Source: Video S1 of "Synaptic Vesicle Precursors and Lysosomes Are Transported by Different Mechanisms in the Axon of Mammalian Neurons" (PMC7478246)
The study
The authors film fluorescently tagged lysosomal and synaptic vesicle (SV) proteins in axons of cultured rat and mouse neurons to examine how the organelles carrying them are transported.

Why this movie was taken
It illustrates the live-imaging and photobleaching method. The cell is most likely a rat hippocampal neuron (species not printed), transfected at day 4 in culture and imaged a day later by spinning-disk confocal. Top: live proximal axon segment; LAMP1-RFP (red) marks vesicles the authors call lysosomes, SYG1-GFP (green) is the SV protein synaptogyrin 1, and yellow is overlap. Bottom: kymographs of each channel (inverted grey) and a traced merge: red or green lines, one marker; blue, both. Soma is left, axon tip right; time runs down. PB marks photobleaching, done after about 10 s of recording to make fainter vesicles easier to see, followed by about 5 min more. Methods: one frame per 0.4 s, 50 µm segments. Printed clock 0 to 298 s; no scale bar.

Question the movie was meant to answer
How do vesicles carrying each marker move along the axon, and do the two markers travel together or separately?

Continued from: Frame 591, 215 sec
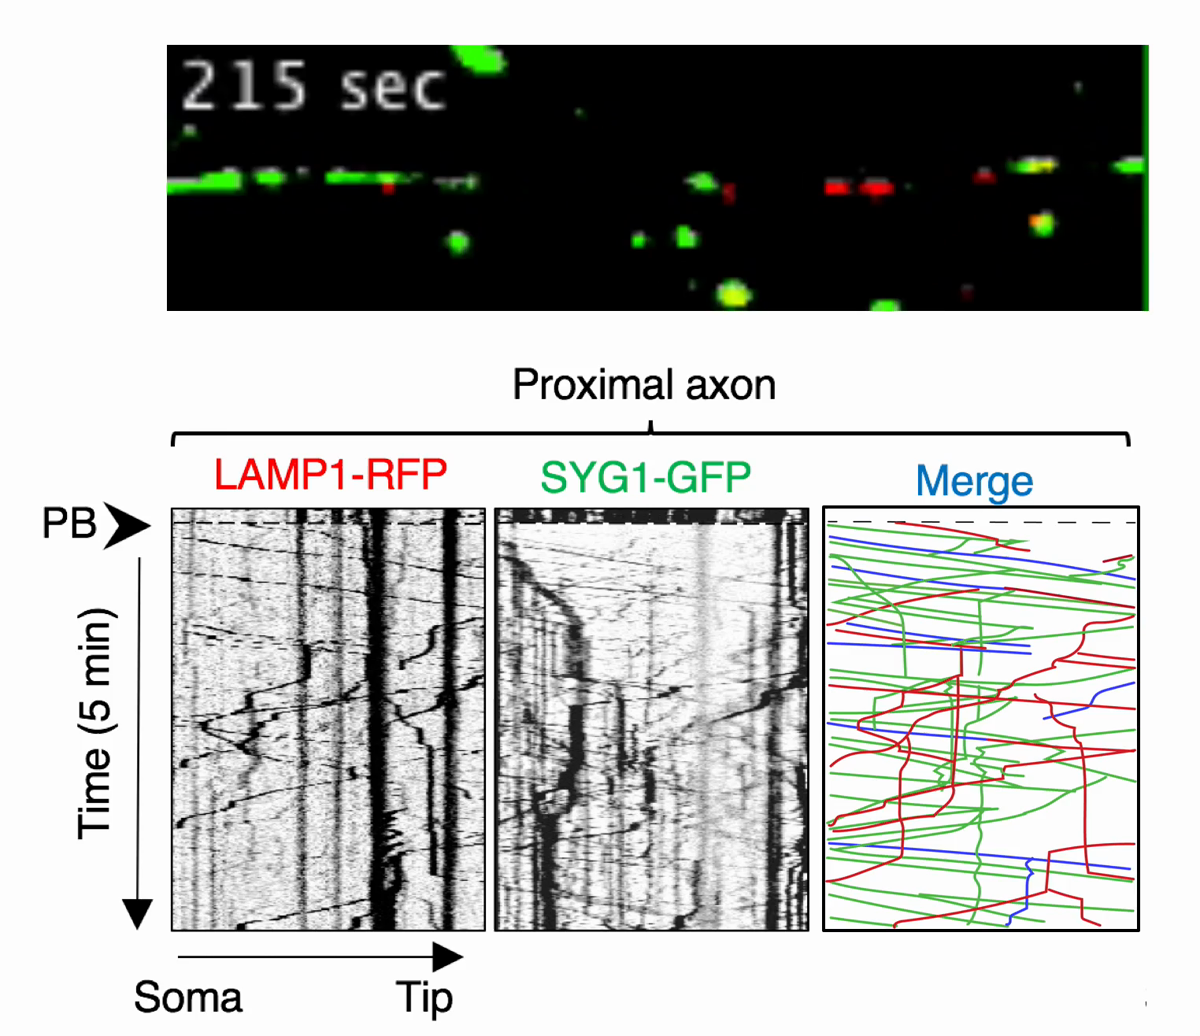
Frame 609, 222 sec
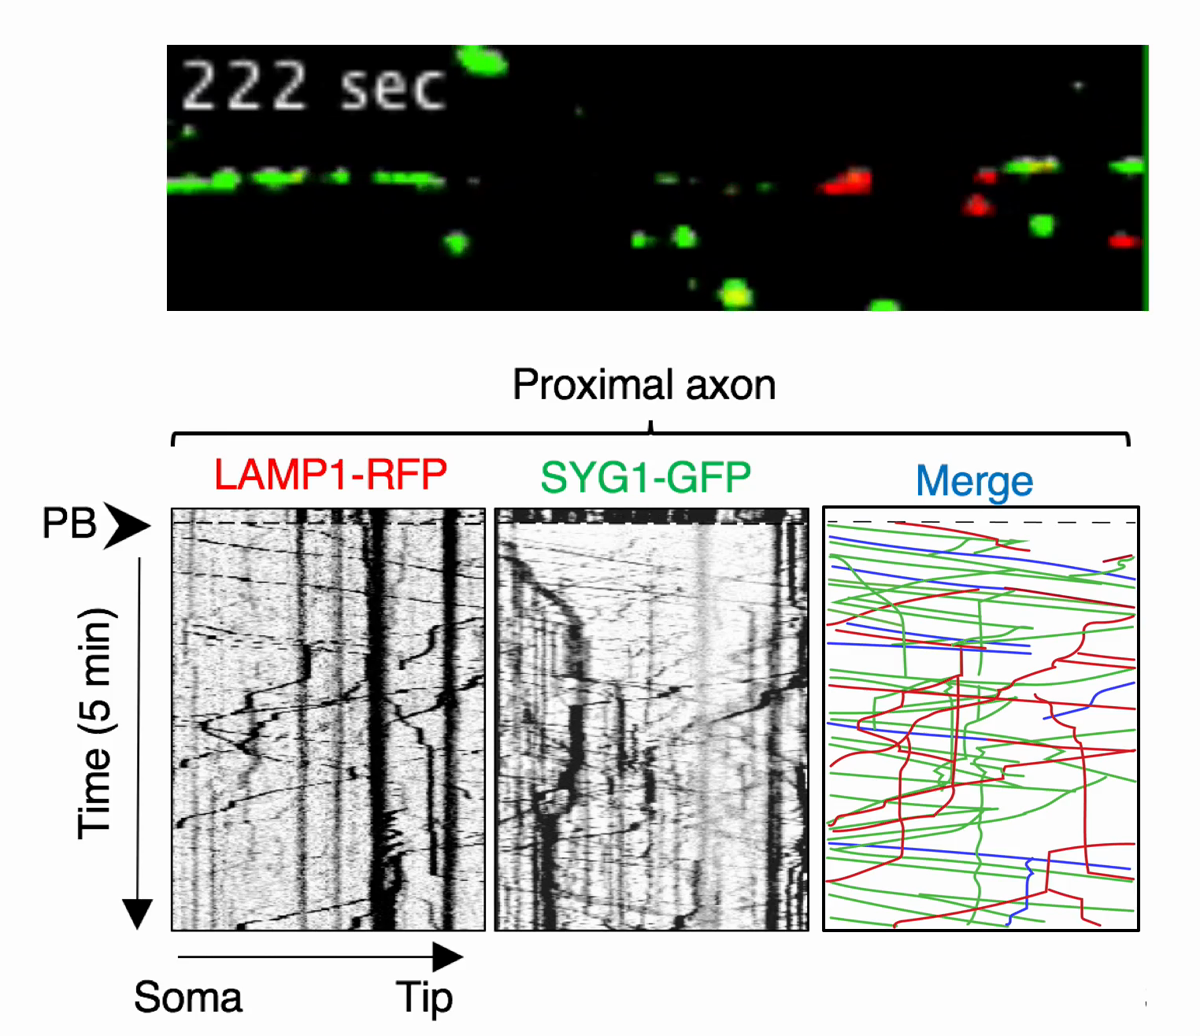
A second LAMP1 organelle is moving in along the oblique off-axis route used by the last one, its motor unknown because the polarity of that track is not shown. Until about 218 s it overlapped a SYG1 spot beside the last swelling; it then edged free, moving about 2 µm in the last 2 s (50 µm scale). The SYG1 spot stayed behind, no longer LAMP1-positive, so these were probably separate organelles. Another LAMP1 spot has just appeared farther out on roughly the same line. Successive carriers on one path favour a real track, such as a side branch or crossing neurite, and argue against a single drifting organelle.

The earlier large arrival wavered beside the main swelling and now almost merges with it. Such jitter suggests tethering or opposing motors, as its wavering kymograph track also indicates.

On the soma side, the moving LAMP1 carrier advanced another 4–5 µm through SYG1-rich axon, slowing near the end, so its renewed SYG1 contact was again probably passing. The LAMP1 carrier short of the last swelling remains paused.

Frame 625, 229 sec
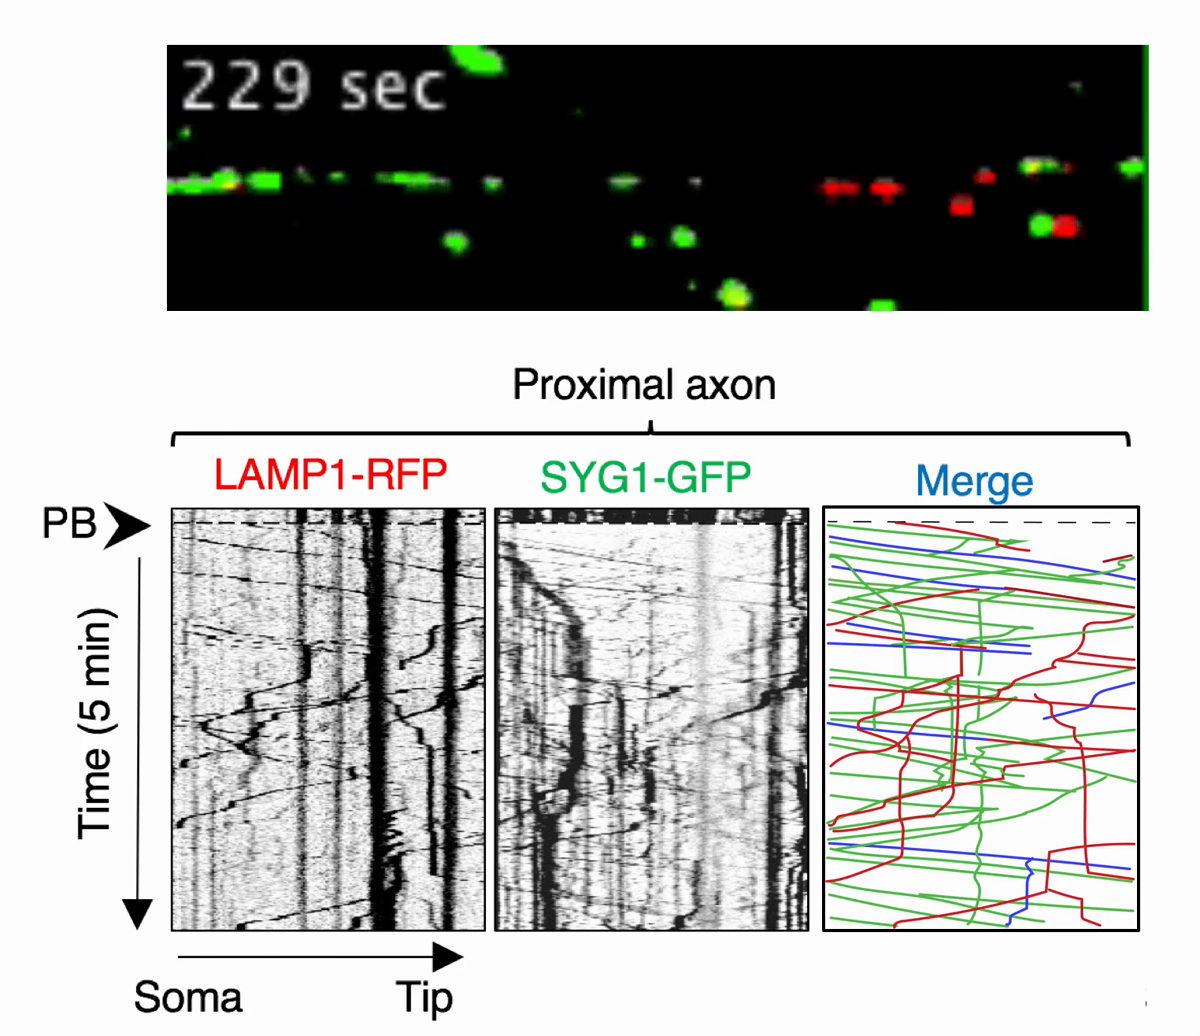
The LAMP1 organelle beside the main parked swelling is probably caught between opposing motors or held on a tether. It stayed merged with the swelling until about 227 s, then moved back toward the tip, leaving the two about 2 µm apart (50 µm scale). The swelling kept its place, so they had not become one organelle, and the wavering kymograph track fits such reversals.

On the oblique route, the second LAMP1 organelle moved on for about another second, then paused. The one behind it advanced steadily by nearly 3 µm at about 0.4 µm/s and now abuts the SYG1 spot, which has not moved. This supports a shared track and, again, an encounter rather than shared membrane.

In the axon, SYG1 that had collected in the bleached middle has begun to leave, about 3 µm somaward without visible LAMP1, so dynein is probably starting an independent SYG1 run. A faint LAMP1 spot seen on the soma side of the last swelling by 225 s is followed by one on its tip side at 229 s, possibly a kinesin-driven carrier crossing it. The carrier paused just short remains there, while near the soma LAMP1 edged another few micrometres somaward through SYG1-rich axon.

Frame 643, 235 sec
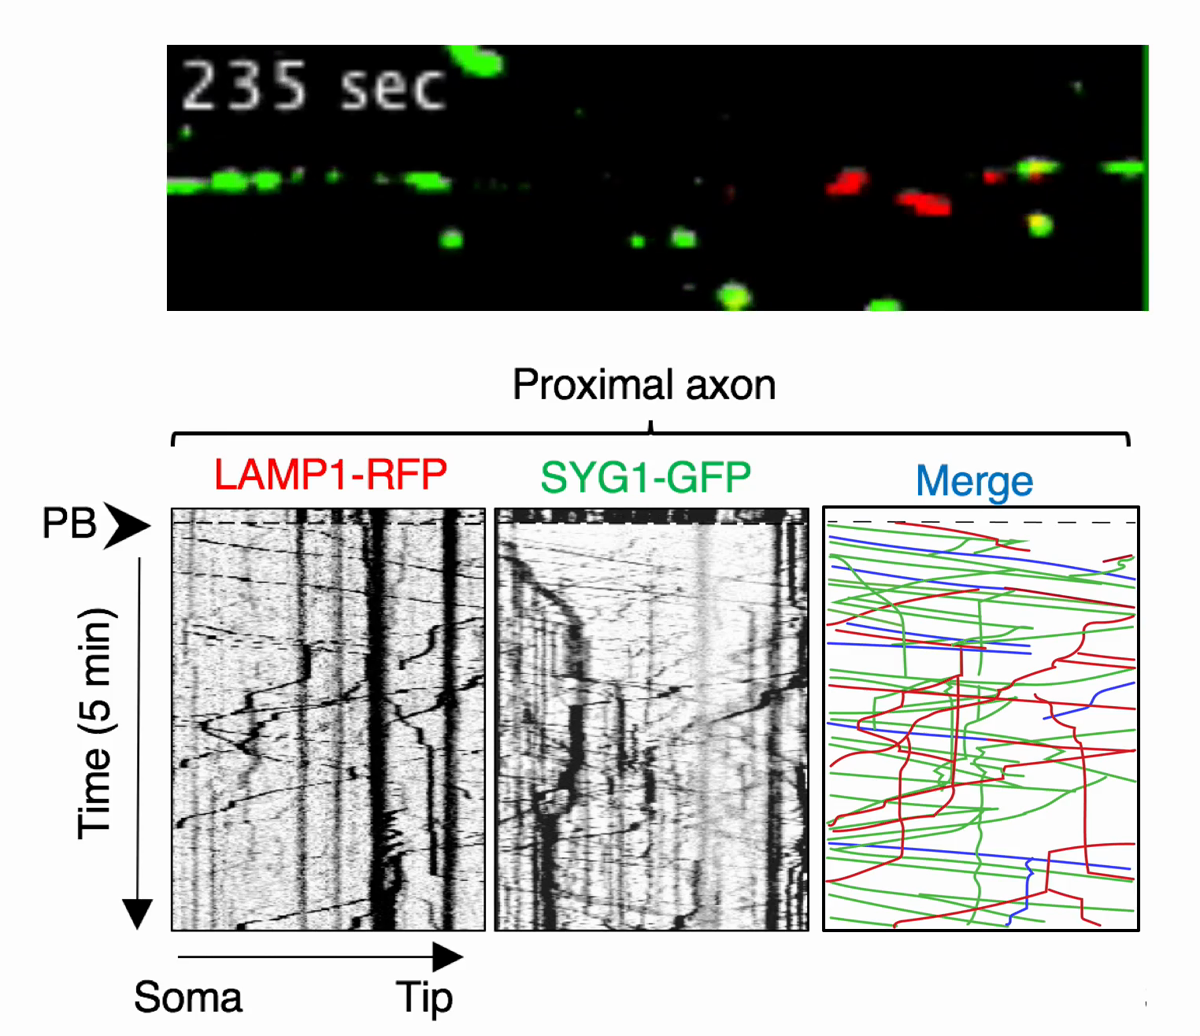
LAMP1 organelles keep arriving one after another along the oblique route. The organelle abutting the SYG1 spot overlapped it, emerged on its other side by about 232 s, then jumped about 3 µm within a second (50 µm scale). It now appears to have caught the slower one ahead, as a single elongated LAMP1 signal. The SYG1 spot stayed put and free of LAMP1, until another LAMP1 organelle following behind reached it. The present overlap is therefore probably a second encounter, and its membranes need not be shared.

In the axon, the SYG1 carrier without visible LAMP1 kept running somaward at about 1.5 µm/s until 232 s, then was lost, perhaps into the large SYG1 patch. This is good evidence of independent transport, probably by dynein, though faint LAMP1 could be missed.

The wavering LAMP1 organelle reversed again and has rejoined the main swelling, supporting a tether or opposing motors. The carrier short of the last swelling remains paused; LAMP1 near the soma has faded or left.

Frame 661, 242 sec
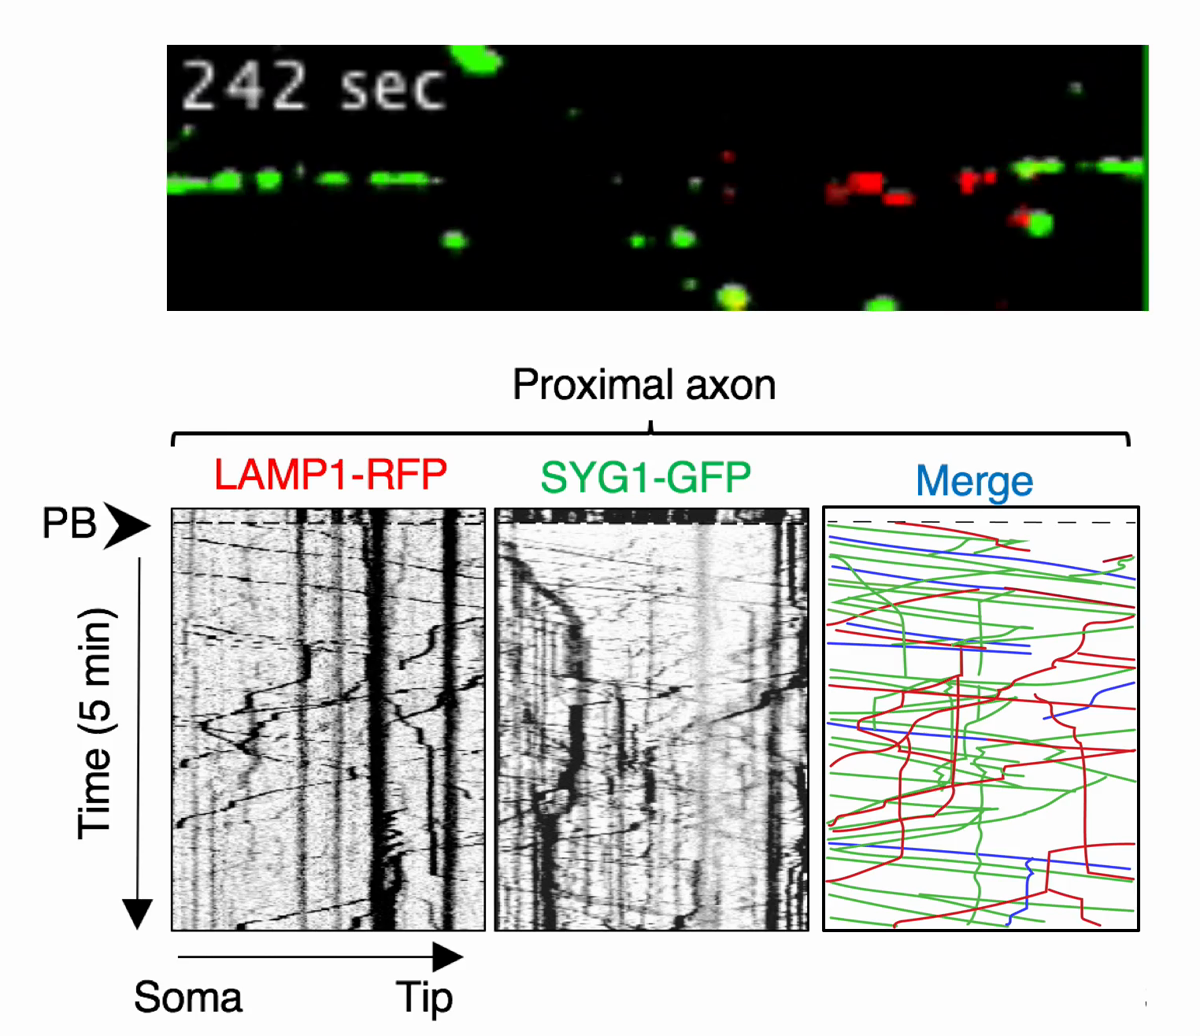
The oblique LAMP1 route probably belongs to a neurite crossing this axon at the main swelling. Between 236 and 242 s a small LAMP1 organelle left the swelling on its soma side and climbed off the axon's line for about 4 µm (50 µm scale), continuing the oblique path beyond the axon. Microtubule polarity in a crossing neurite is unknown, so its traffic cannot be assigned to dynein or kinesin, and some of the wavering at the swelling may belong to it. The elongated LAMP1 signal on this route reached the swelling's vicinity by 239 s, then resolved into parts. One appears merged with the cluster and a smaller one trails, which favours separate organelles briefly touching. LAMP1 farther out edged past the stationary SYG1 spot but still abuts it.

In the axon, dynein is probably bringing another LAMP1 carrier in from the distal end. LAMP1 appeared over SYG1 at the tip-side edge at 238 s, overlapped the last swelling around 240–241 s and now lies just somaward of the paused carrier, about 7 µm in 4 s. The tracing places a LAMP1-only somaward run here. It left the swelling's SYG1 behind, so the overlap was probably a passing encounter. It also seems to have overtaken the paused carrier, so that pause is specific to one organelle rather than a blocked track.

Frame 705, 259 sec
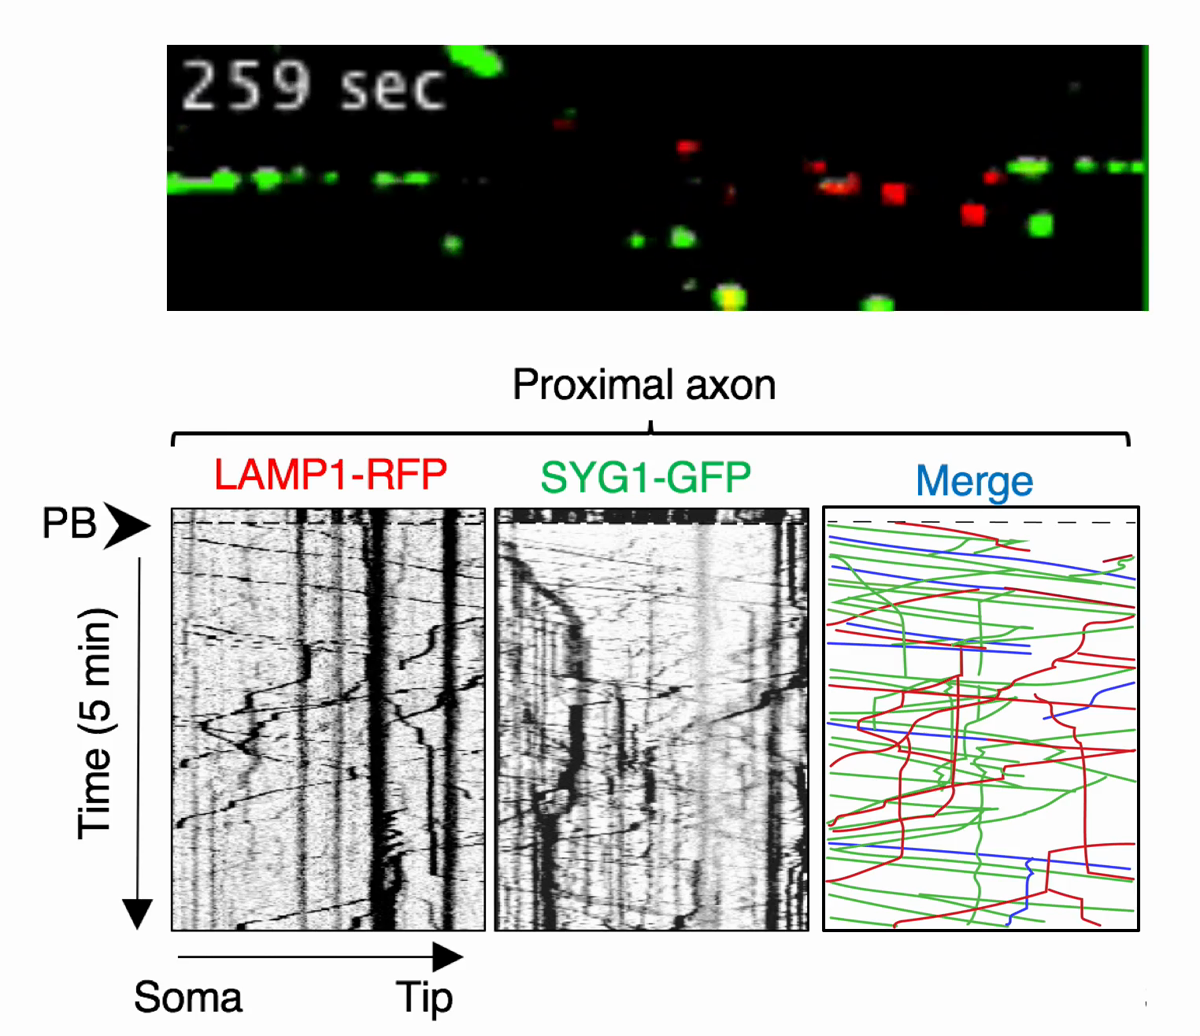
The oblique LAMP1 route looks still more like a neurite crossing this axon near the main swelling. LAMP1 spots now lie on both sides of the axon along one smooth line, and the spot that had left on the soma side stepped farther off-axis between 250 and 256 s. On the same route, the LAMP1 organelle beside the stationary SYG1 spot stayed until about 256 s, then moved roughly 2 µm away (50 µm scale), leaving SYG1 behind. Even an encounter this long need not mean shared membrane.

In the axon, kinesin probably drove a SYG1 carrier tipward at about 2.5 µm/s from 245 s. It overlapped LAMP1 near 248 s only where a faint LAMP1 spot is parked, and showed no visible LAMP1 just beyond it, so that overlap was probably an encounter. It reached the main swelling by 250 s, and SYG1 has overlapped LAMP1 there since. The tracing draws a two-marker run through this point toward the tip and a second two-marker track that starts and pauses here, but resident LAMP1 means this view cannot confirm either. The carrier short of the last swelling remains paused.

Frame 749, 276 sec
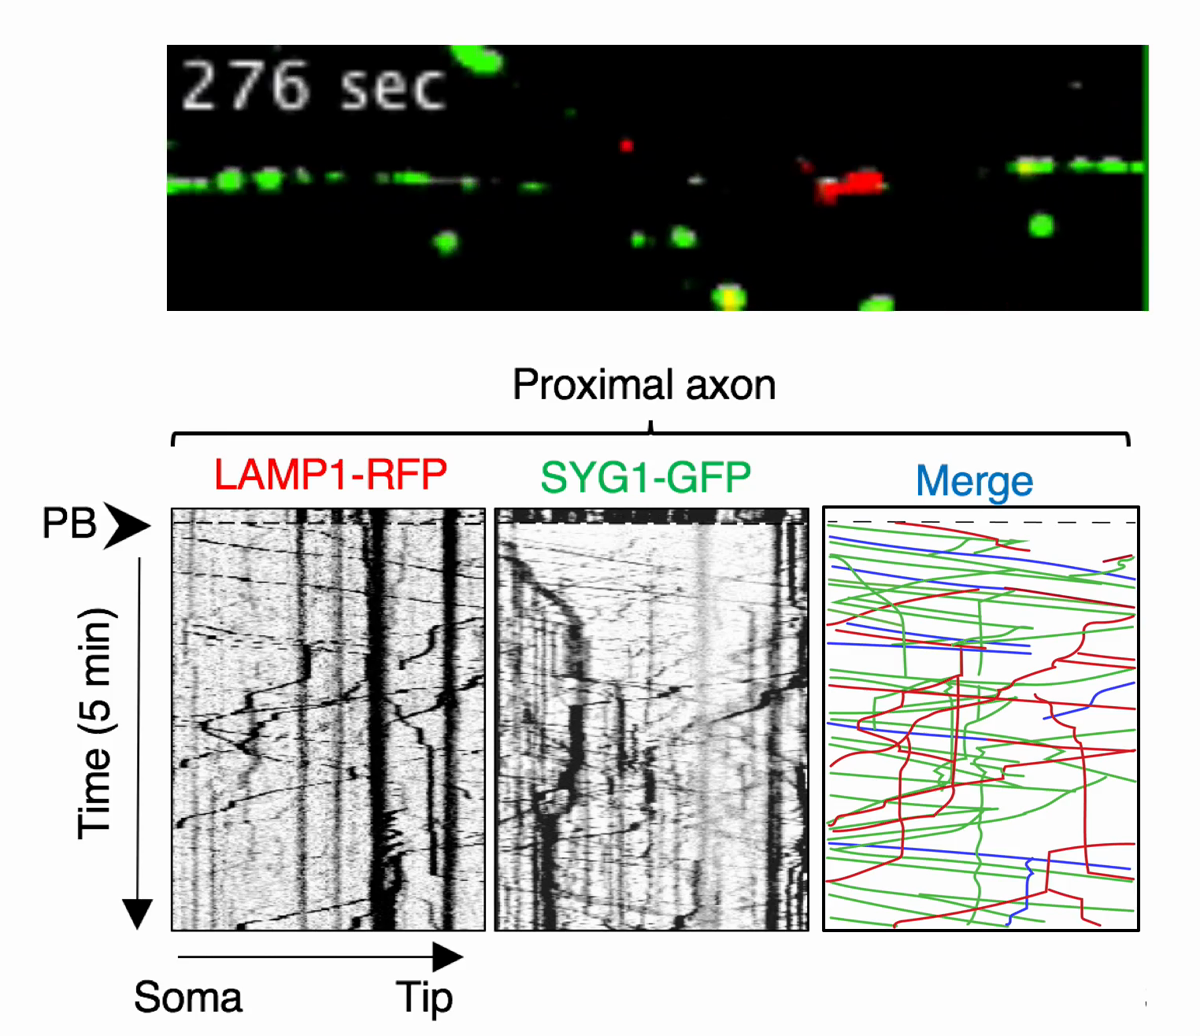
The carrier paused just short of the last swelling for about 90 s has probably been released to kinesin. Between 259 and 262 s its LAMP1 spot vanished while LAMP1 brightened over the swelling, about 2 µm tipward (50 µm scale). LAMP1 then appeared on the swelling's tip side at 263 s and near the tip-side edge a second later, so the whole run was about 7 µm at nearly 2 µm/s. The tracing sends a LAMP1-only carrier tipward here at this time. The swelling's SYG1 stayed behind, so the overlap on the way was probably an encounter.

On the probable crossing neurite, LAMP1 organelles bunched at the main swelling. One advanced about 2 µm by 262 s and joined the organelle beside it; by 276 s their signal had merged with the swelling. Earlier separations argue against calling this fusion. On the other side, a LAMP1 spot stationary until about 272 s moved roughly 3 µm farther away, so pausing ends organelle by organelle.

SYG1 still overlaps LAMP1 at the main swelling, matching the traced two-marker pause. SYG1 without visible LAMP1 has appeared beyond the soma-side strand, direction unresolved.

